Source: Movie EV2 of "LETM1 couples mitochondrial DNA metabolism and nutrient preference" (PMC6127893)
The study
The authors examine mitochondria and nutrient use in primary skin fibroblasts from patients with Wolf-Hirschhorn syndrome (WHS), a disorder caused by deletions on one chromosome 4 that often remove one copy of LETM1, and compare them with fibroblasts from healthy controls.

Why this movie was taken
To follow fibroblasts in medium where glucose and pyruvate are replaced by the ketone body beta-hydroxybutyrate (0.3 mM). From the text, this movie most likely shows WHS cells lacking one LETM1 copy, and Movie EV1 control cells; the supplied caption does not say so, nor which patient line is used. Label-free phase-contrast images from an IncuCyte live imaging system, single panel, no fluorescent markers. The printed clock runs from day 0, 0:00 to day 7, 23:00, about 1 h per frame (the methods state 3-h intervals). Scale bar 300 µm; printed field 1.70 x 1.27 mm. The last frame is largely corrupted by video decoding; flat grey areas there are not real.

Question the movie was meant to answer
How do the number, shape and condition of the cells change, if at all, over about eight days in this medium?

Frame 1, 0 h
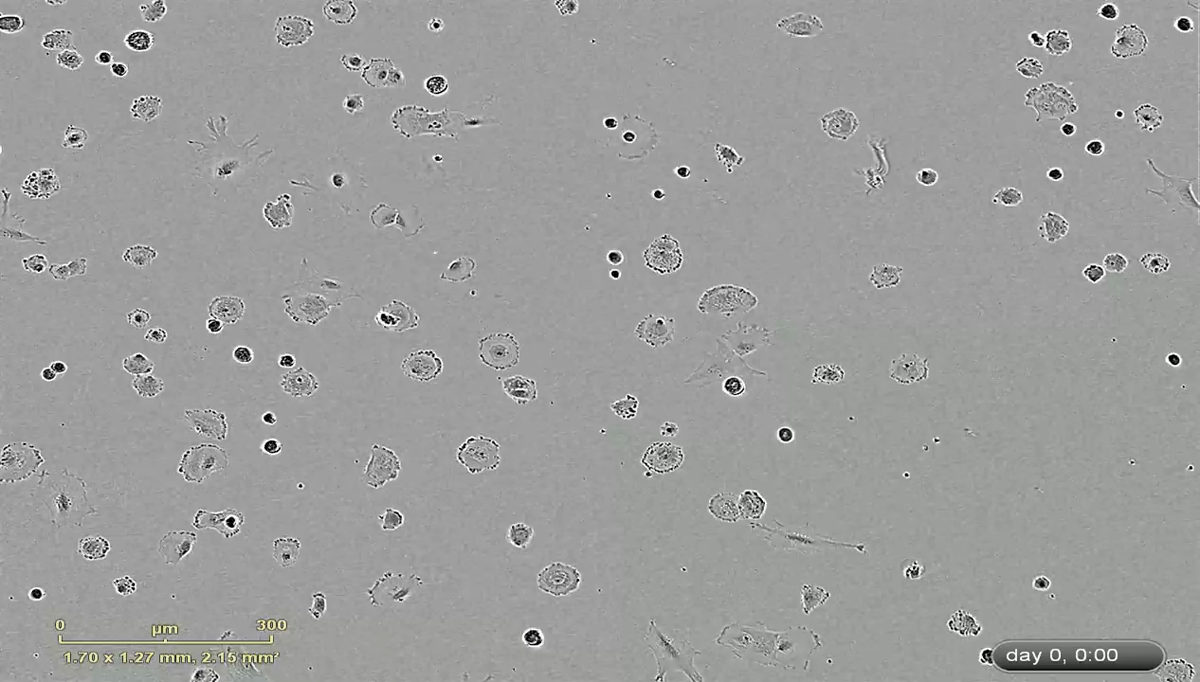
These are skin fibroblasts, probably WHS cells with one LETM1 copy, and each normally grips the dish through integrin adhesions, spreads by actin-driven protrusion, polarizes into a spindle and crawls and divides. In their mitochondria, LETM1 sits in the inner membrane and supports potassium/proton balance, and so organelle volume; a role in calcium exchange is also proposed. Fibroblasts usually take much of their ATP and building material from glucose. Here, beta-hydroxybutyrate must be oxidized to acetoacetate and converted to acetyl-CoA inside mitochondria, bypassing glycolysis and pyruvate dehydrogenase. The movie asks whether the cells can sustain themselves this way, although amino acids such as glutamine, if present, could also contribute.

The population looks recently plated and only partly spread. Most cells are separate, flattened discs with scalloped, beaded margins, as expected when protrusion extends in all directions before a front and rear are chosen. Many others remain compact and round, either not yet attached or already dying; one frame cannot separate these. A few are further along, with broad, thin lamellae, finger-like extensions or a spindle shape. The low density leaves ample room to migrate and proliferate, so contact with neighbours should not limit growth at first.

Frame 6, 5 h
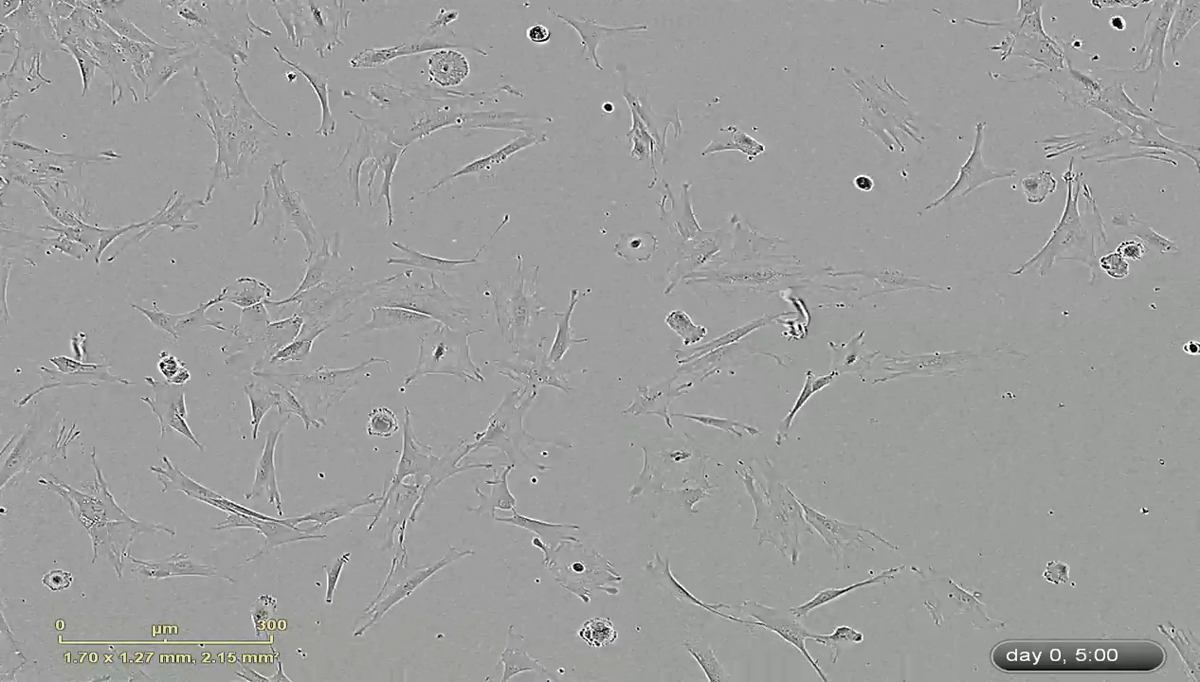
Most of the fibroblasts have moved from attachment to full spreading and polarization, becoming spindle-shaped or multipolar cells with long processes and thin lamellae. The change is gradual and unsynchronized: some discs lose their symmetry within 1-2 h, while many compact cells flatten only at 3-5 h. Actin polymerization probably first pushes the edge out all round; integrin adhesions and actomyosin contraction then stabilize a few protrusions and pull in the margin between them. Neighbours now touch and overlap in places, yet open dish remains.

This settles part of the earlier ambiguity: many of the round cells were viable and still attaching, since few remain round. Those few could be slow, dying or entering mitosis. The larger occupied area reflects spreading, as I see no clear division.

Actin turnover and contraction consume ATP, so the cells evidently still have usable energy. That does not show that they burn beta-hydroxybutyrate; stored nutrients or amino acids could probably support these early hours.

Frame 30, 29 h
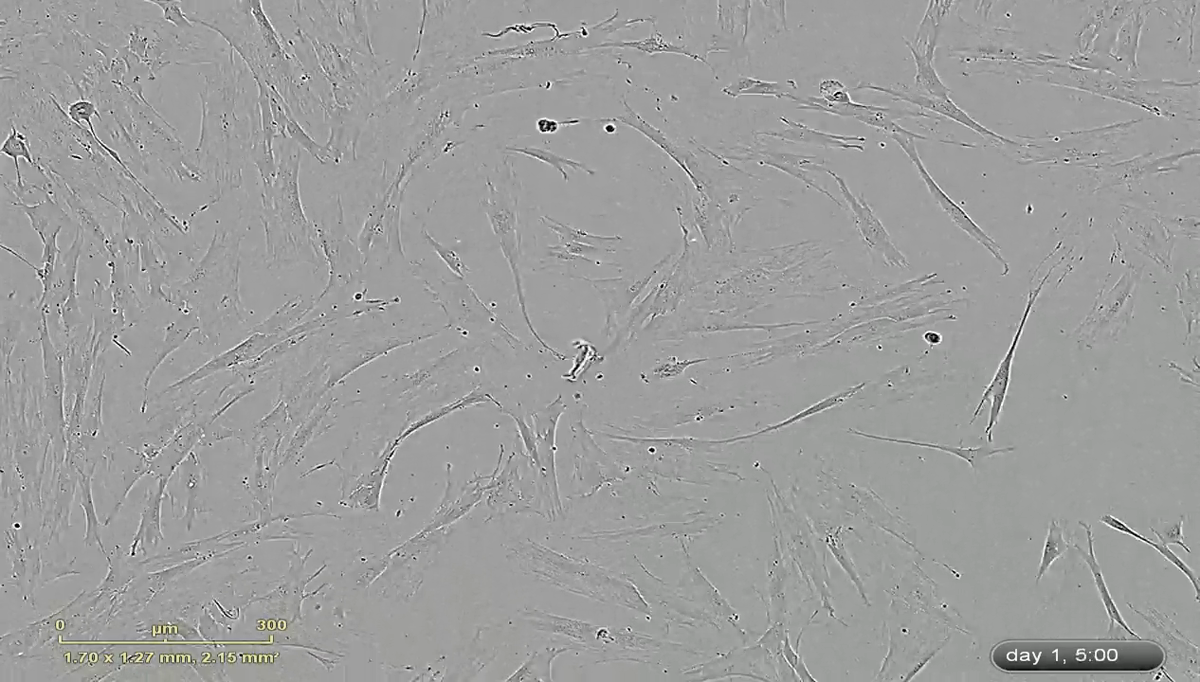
The fibroblasts have finished settling, are organizing into a loose, locally aligned sheet and have begun to divide. Nearly all the compact cells left at 5 h are gone by 9 h, probably because most spread. By about 17-21 h the cells are longer, flatter and so lower in contrast, and neighbours lie parallel in streams; after that, rearrangement is slower. Fibroblasts in other cultures align when colliding cells redirect protrusion along each other's flanks, and that probably happens here, since order is clearest where cells are crowded and open dish persists elsewhere.

Some isolated rounded cells are clearly mitotic. A spindle rounds at 17 h and is two spread cells by 19-20 h. Another rounds at 23 h with a bar across it, probably chromosomes at metaphase, and by 25 h two flat cells lie side by side at its site. Cover has increased, but elongation and migration probably account for most of it.

At 29 h a few cells are compact with thin tails, which probably means they are entering or leaving mitosis, though early retraction is possible. Small dark particles are more numerous in the crowded region and could be shed debris. A day of shape change and division shows continued energy supply, not which fuel provides it.

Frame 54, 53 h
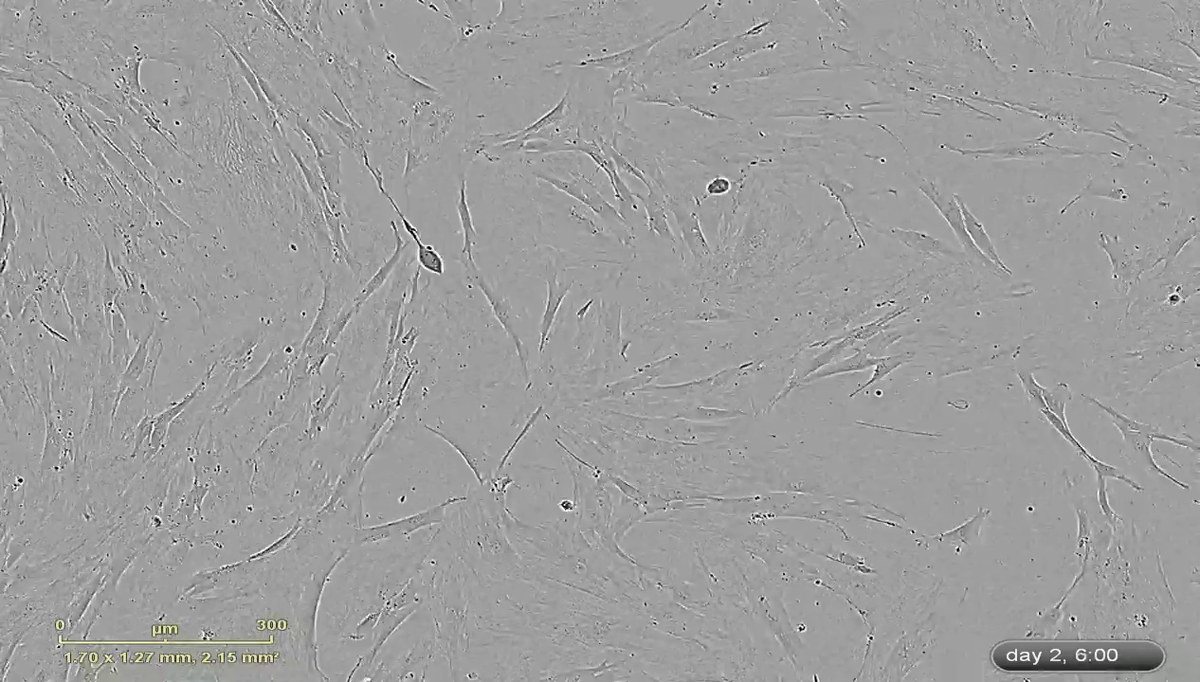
The fibroblasts remain well spread and motile through the second day and keep dividing, moving along and past one another while keeping their local streams. Spindle cells enter and leave the central clearing within 4-8 h, and its arc of elongated cells breaks up and re-forms differently. More cells now reach into the sparse region, though gaps persist. Such turnover implies continuing actin remodelling, adhesion release and actomyosin contraction, and therefore ATP supply.

Division is resolved at the lower edge of the sheet: one cell rounds at 34 h, respreads with a ruffled rim at 35-36 h and is two separate cells by 37 h. Other large, compact cells appear singly, notably at 41 h and again at 53 h, when one keeps a long tail. Those at 41 h begin to respread within 1-2 h, as mitotic cells do, so detachment is the less likely reading, although two daughters are not resolved at each site. The modest gain in cover still cannot measure growth.

The possible retraction raised at 29 h has not become widespread, which argues against early collapse. Persistent particles may be shed debris; their origin is uncertain.

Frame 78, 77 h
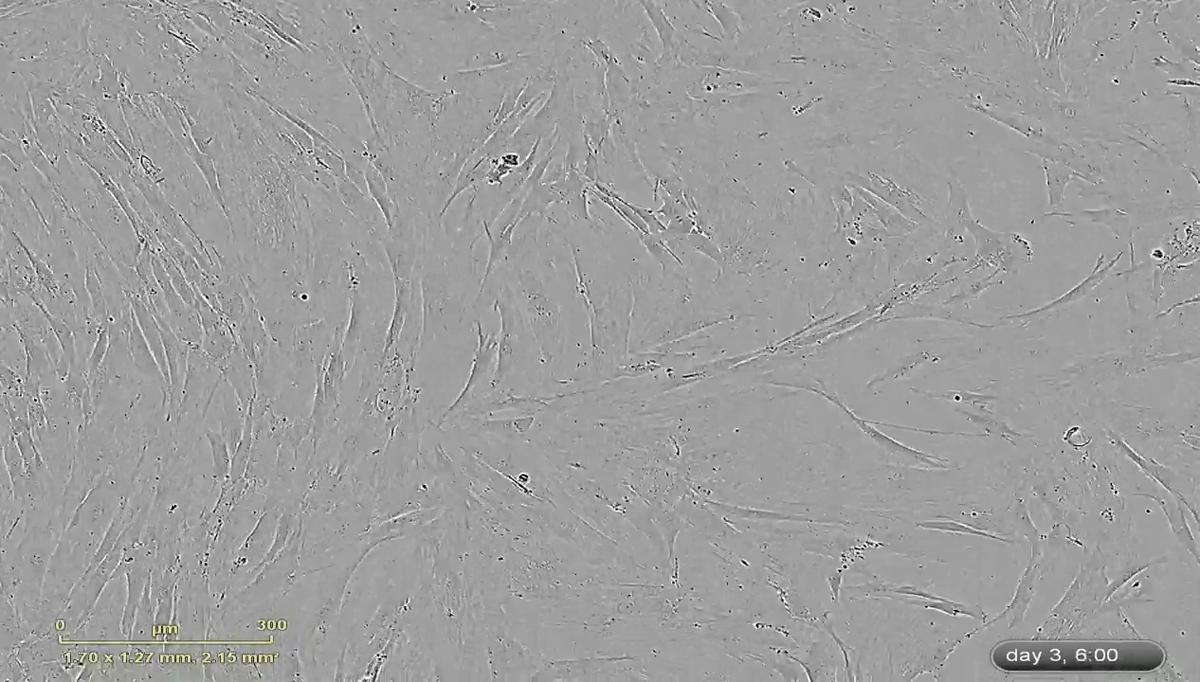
The fibroblasts stay spread and motile through the third day, and their main change is in organization. From about 61 h, spindle cells meet end to end across the sparse region, and by 69-77 h they form a long, continuous cord. Contact guidance along neighbours, perhaps helped by matrix they have deposited, could produce this. The crowded sheet keeps its parallel order, while gaps elsewhere show that cover has grown little.

Division continues inside the crowded stream: a spindle becomes two round bodies joined in a line at 61 h, and by 62 h two flattening cells have moved apart along the stream. The tailed cell of 53 h has flattened again by 55 h, and a cell that is compact at 69 h is gone an hour later. Near that site at 77 h lies an irregular, two-part dark body. It was absent an hour before, and the small fragments beside it were already there, so it could be young daughters as easily as a dying cell. A small round body that persists for the whole day is too long-lived for normal mitosis and is likely a dead cell or debris.

One granule-rich cell hardly moves for 24 h; its granules could be lipid droplets, lysosomes or vacuoles. Overall, the cells maintain themselves, with divisions that do not yet give obvious expansion.

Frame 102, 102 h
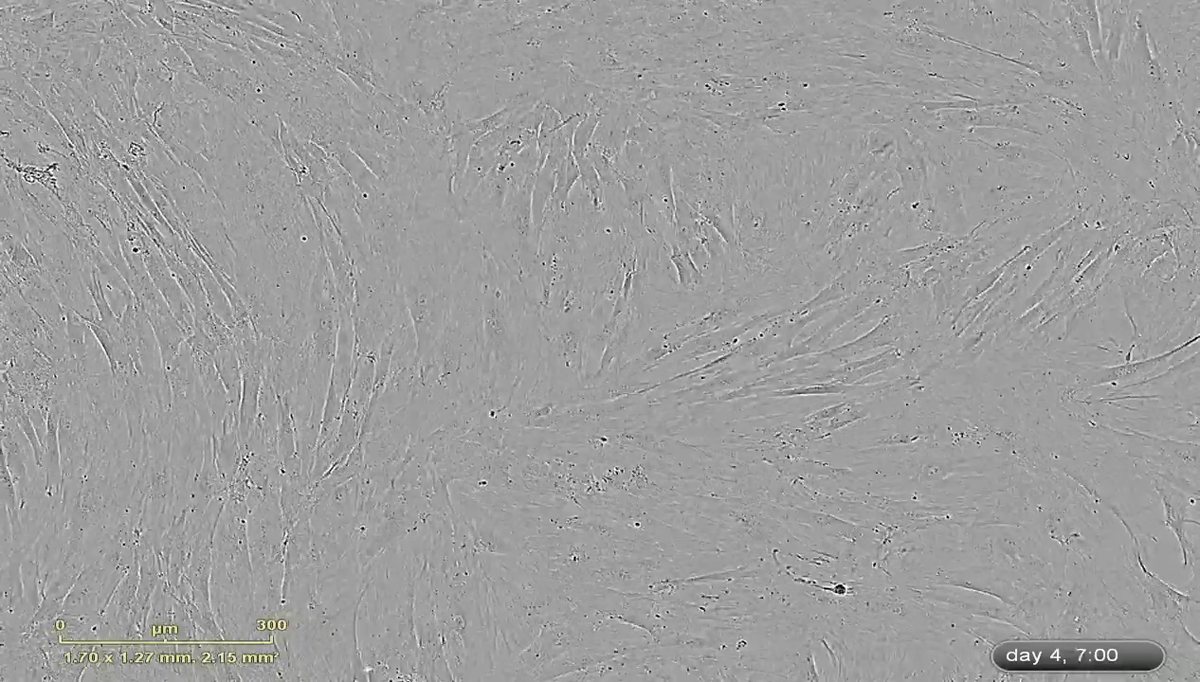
The fibroblasts are filling the remaining open dish and now form a near-continuous sheet. The single cord of 77 h broadens into a band of parallel spindles by 98-102 h, and flat cells occupy much of the sparse region, probably as newcomers align along those already there. The crowded streams do not thin, so redistribution within this field alone is unlikely to explain the gain.

Division probably contributes: three large, rounded cells appear at 89 h and three elsewhere at 93 h, and most flatten or leave their sites within 1-2 h. At one 93 h site, two smaller cells lie apart an hour later, as daughters would. Another 93 h cell divides unequally or fails: a spindle flattens at its site while a small dark body pulls away, rounds up and shrinks over the next four hours, probably a dying daughter or a shed fragment. Immigration could also add cells.

Losses look scattered: two dark, retracted bodies at 102 h could be stressed or dying cells. My 77 h view of no obvious expansion therefore no longer holds, but the fuel remains unidentified.

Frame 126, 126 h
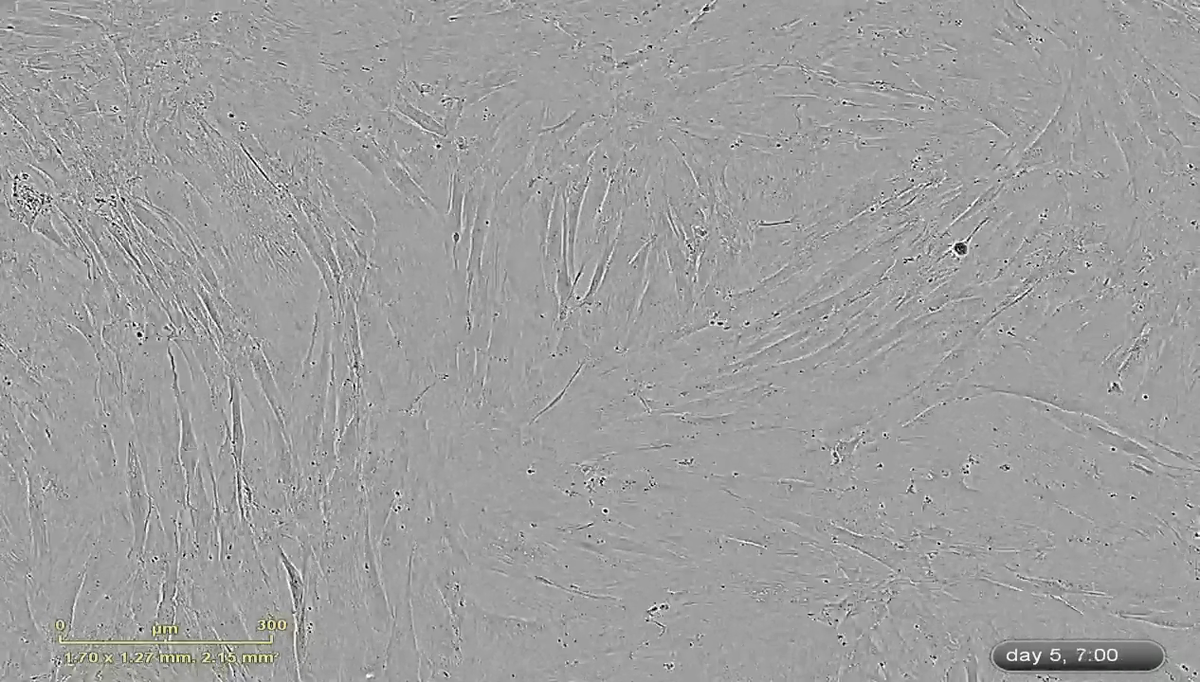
The fibroblasts now mostly maintain and reorganize a near-continuous sheet, and they round up much less often than before. Hourly images from about 101 to 124 h hold fewer than one compact cell on average, against about three over the preceding days. Few cells are dividing or dying, perhaps because crowding holds them out of the cycle. An interruption in imaging near 100 h, when the plate may have been handled, could also have contributed.

Parallel streams keep their positions while individual spindles shift within them, and the band that grew from the cord spreads into a broad fan by 114-118 h. By 118-126 h, many spindles in the streams have sharper edges, probably because crowding makes them narrower and thicker, though mild retraction could look similar. In the companion movie of cells on the same medium, compact cells rise from almost none to about 180 over the same hours; here there is no such collapse.

At 106 h, one spindle in the fan gives way to two small tailed bodies end to end, both flat by 107 h, so this is probably a division. A fan cell that is oval at 125 h is round with fine processes at 126 h and could be entering mitosis or dying. One retracted body of 102 h is gone by 106 h; the other, at the sheet's edge, becomes a granule-filled cluster, a stressed cell or carried debris.

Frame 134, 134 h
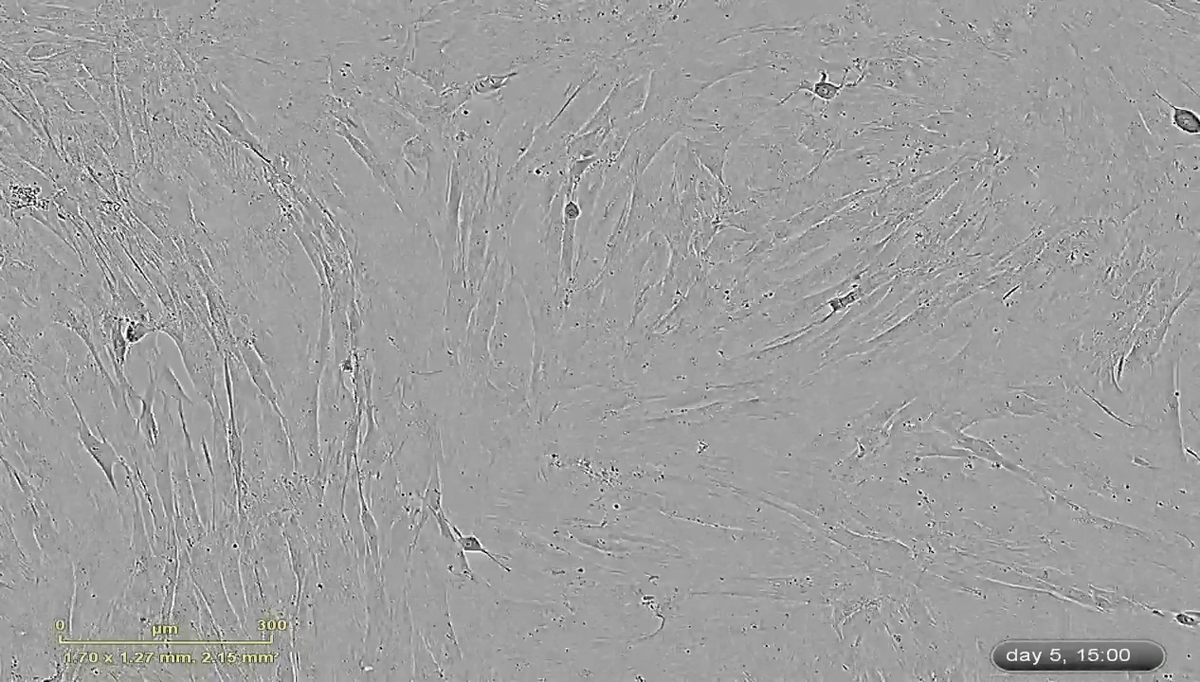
The fibroblasts are rounding up again after about a day with almost no compact cells, and at least some are dividing within the near-continuous sheet. Compact cells appear singly across the streams and fan in almost every image, and most are unrecognizable at their sites within 1-2 h. That suits mitotic rounding, when cells loosen adhesions, stiffen their cortex, divide and respread, better than slow death. The 126 h round cell, for example, is gone by 127 h without an obvious clump, so mitosis is now the better reading for it. Two cells rounded at 127 h are flat or gone by 129 h, and another in the stream rounds at 129 h, looks two-part at 130 h and is long, thick spindle material by 131 h.

A large round cell in the stream at 133 h becomes two bodies side by side by 134 h, and along the fan two small angular bodies lie joined end to end. Both are probably young daughters. About six compact cells at 134 h, several with tails or processes, may include stressed cells.

The sheet keeps its architecture, so any losses are balanced or few. The granule-filled cluster barely moves, which favours debris or a failing cell.

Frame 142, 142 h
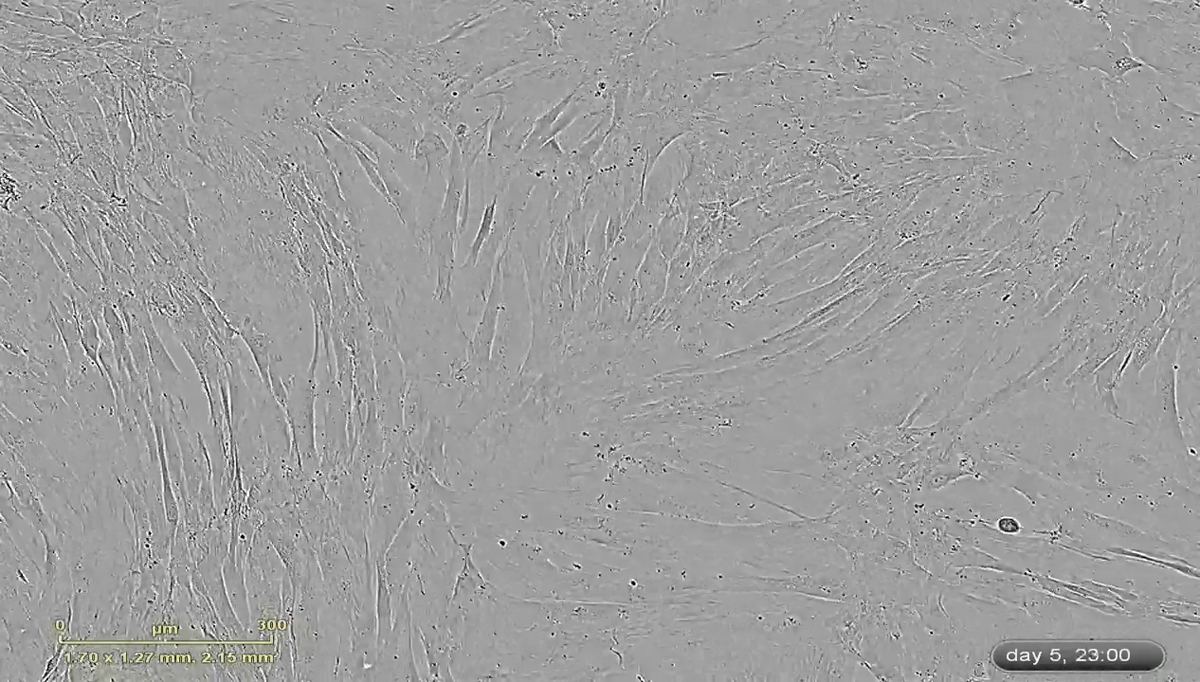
The fibroblasts are dividing late on day 5, and one division is now fully resolved. At the upper edge of the fan a cell rounds at 135 h, is two equal bodies pressed together along a flat boundary at 136 h, and is two spread cells side by side by 137 h, which elongate into spindles by 138-139 h. Rounding, cytokinesis and respreading therefore take about two hours here. Above the stream, a second cell is two angular bodies at 136 h and two flat cells at 137 h. A tailed cell at the stream's lower margin also becomes two dark bodies by 137 h, with only spread cells there at 138 h.

Others go less smoothly. A cell at the stream's outer edge stays round from 137 to 140 h, looks two-part at 141 h and is gone at 142 h, a slow division or a detachment. Beside the stream, a retracting cell rounds at 136 h, blebs heavily at 137 h and leaves only small dark fragments at 138 h, so it probably died.

Compact cells peak at about eight at 135-136 h and fall to one clear example at 142 h, as though a wave of division were passing, though chance could do the same. The streams and fan persist without visible thinning, and the granule-filled cluster drifts only a few tens of micrometres.

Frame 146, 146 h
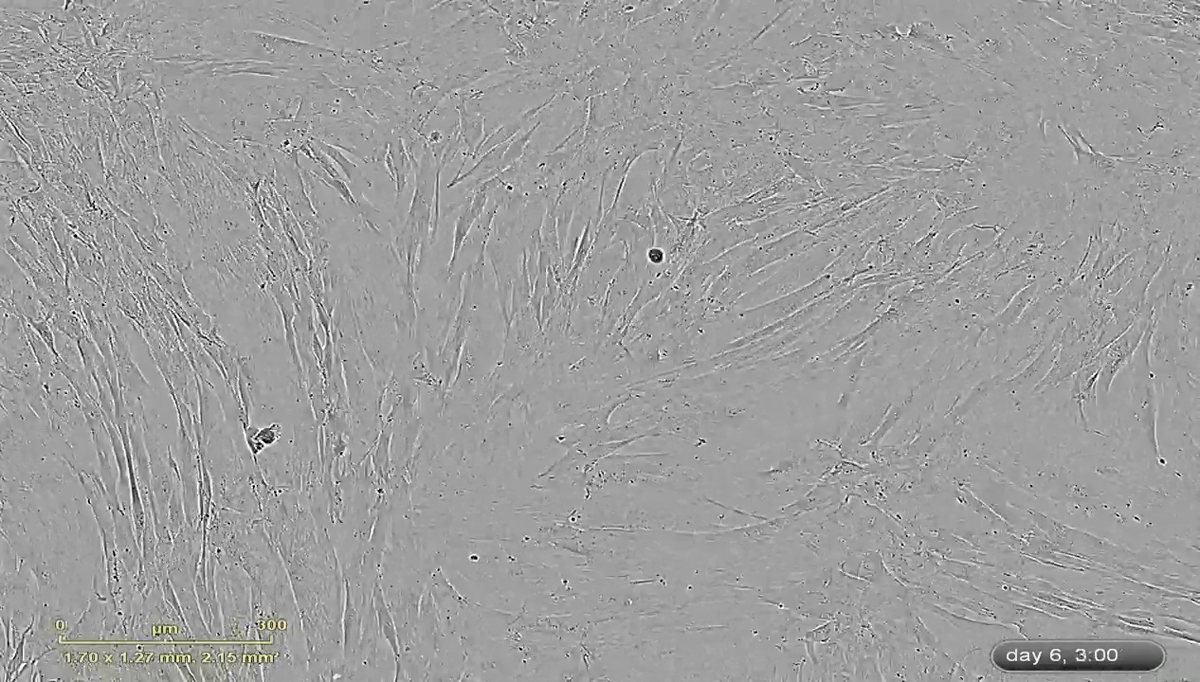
The fibroblasts are still entering division in the crowded sheet. Four compact cells appear at 143 h, three in or beside the streams and one in the fan, so the drop to one at 142 h was probably chance rather than slowing from crowding. Two of the stream cells show a faint bar across the middle, possibly aligned chromosomes, and neither remains compact at its site an hour later. The fan cell goes from tailed to round by 144 h and is gone by 145 h.

The clearest sequence is at the stream's inner edge: a spindle thickens at 143 h, draws in its processes and stays round at 144-145 h, then becomes a lobed, granular body by 146 h. This fits mitotic rounding followed by cytokinesis, but its ragged outline could equally be apoptotic blebbing; respreading would decide.

Another cell is round in the fan at 146 h. The streams persist without thinning. The granule-filled cluster leaves view because the field shifts, so its fate is unknown.

